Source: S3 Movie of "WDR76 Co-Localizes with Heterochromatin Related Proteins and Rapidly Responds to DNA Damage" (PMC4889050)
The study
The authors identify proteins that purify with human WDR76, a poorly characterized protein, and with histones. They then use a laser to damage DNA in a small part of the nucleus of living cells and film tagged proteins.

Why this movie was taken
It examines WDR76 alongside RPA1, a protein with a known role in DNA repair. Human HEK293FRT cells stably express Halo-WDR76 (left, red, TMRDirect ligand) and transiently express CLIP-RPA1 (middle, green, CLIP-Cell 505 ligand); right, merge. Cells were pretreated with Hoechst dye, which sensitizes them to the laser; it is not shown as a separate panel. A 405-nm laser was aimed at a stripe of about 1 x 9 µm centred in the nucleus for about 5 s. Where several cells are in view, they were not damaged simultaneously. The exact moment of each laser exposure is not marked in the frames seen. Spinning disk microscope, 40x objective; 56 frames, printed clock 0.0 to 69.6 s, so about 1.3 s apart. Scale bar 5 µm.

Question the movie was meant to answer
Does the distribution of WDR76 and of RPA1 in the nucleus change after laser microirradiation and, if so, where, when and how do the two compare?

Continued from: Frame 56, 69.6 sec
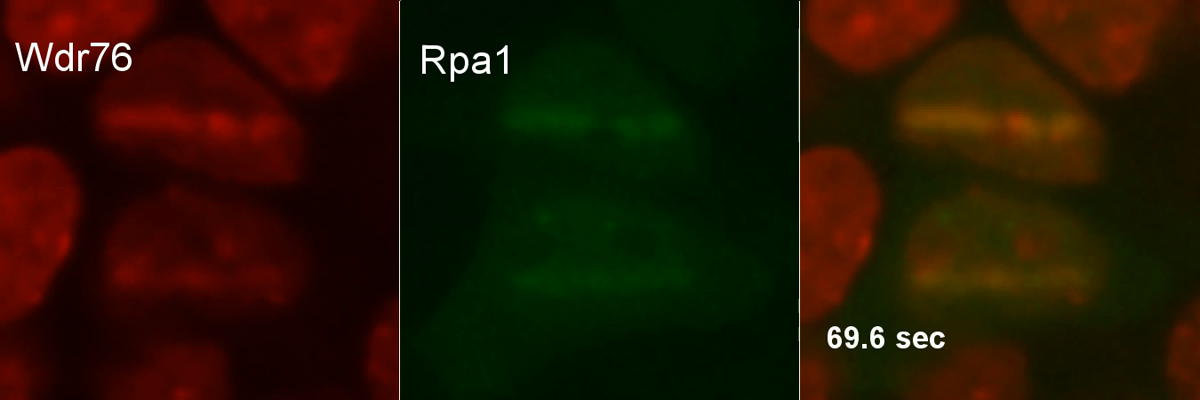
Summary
WDR76, probably mobile and exchanging with chromatin, is captured by laser-damaged DNA within seconds, while RPA1 gathers there more weakly and goes on gaining for longer. At 0.0 s both proteins are at rest, with WDR76 in nucleoplasm and perinucleolar patches and RPA1 diffuse outside probable nucleoli. A sudden loss of signal confined to one nucleus, probably laser bleaching, marks the hits at about 3.8 s (lower) and 7.6 s (upper). WDR76 lines the damage one frame later, at 5.1 s and 8.9 s, nears its plateau within roughly 4 to 12 s on the clock, and then partly leaves: the lower stripe from about 18 s, the upper from about 28 s. About half to 70 per cent of peak contrast remains at 69.6 s. A faint RPA1 band is measurable in both nuclei by 7.6 to 8.9 s, clear by 24.1 s, and still gaining in the upper nucleus until about 49 s; it does not decline. WDR76 probably reads an early, decaying signal, perhaps poly(ADP-ribose), and RPA1 a more durable substrate, probably single-stranded DNA. Undamaged neighbours change little, which argues against general bleaching.

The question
Yes. Both proteins redistribute to the same narrow stripe in both targeted nuclei. The comparison of 0.0 with 8.9 s shows fast WDR76 recruitment, 24.1 s shows strong WDR76 with weaker RPA1, and 49.4 and 69.6 s show WDR76 declining while RPA1 persists. The movie answers clearly whether and where, and that WDR76 enriches more strongly and completes its rise sooner. It answers when only partly. RPA1's onset is near background and not clearly later than WDR76's, and laser-converted Hoechst can mimic an early band in its channel (PMC6392149). A companion movie with the tags swapped shows the same order, with RPA1 rising later and outlasting the WDR76 peak, so the RPA1 response is not just that artefact. Abrupt shifts of undamaged nuclei suggest the clock omits several pauses, probably of about 5 s each, so real times are longer although the two proteins remain comparable. WDR76 loss is not universal: in companion movies some cells keep or still gain WDR76 for about a minute. Only two nuclei are seen, without a tag-only control, and shared location does not show that the proteins interact.

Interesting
First, WDR76's perinucleolar patches fade as stripes form, while most neighbours' patches persist. Most of the loss comes in the same frame as the laser's bleaching step, so confidence that damage draws WDR76 from a heterochromatin reservoir is low. Photoactivated WDR76 in the patches would test it.

Second, in the upper nucleus a bright WDR76 segment lies partly within the RPA1-poor nucleolar area, at its former patch. WDR76 may bind damaged compact chromatin that RPA1 cannot use, or may simply be reloading its old site. Confidence in the mismatch is high, in its cause low. Targeting marked heterochromatin while imaging a damage marker would help.

Third, the upper nucleus gathers far more WDR76 than the lower and so stays more distinct, although its right part loses about the same fraction. Lesion load, chromatin or cell-cycle stage may set capacity and retention. Confidence is low with two cells; laser-dose series with cell-cycle reporters and PARP or PARG inhibitors would test this.

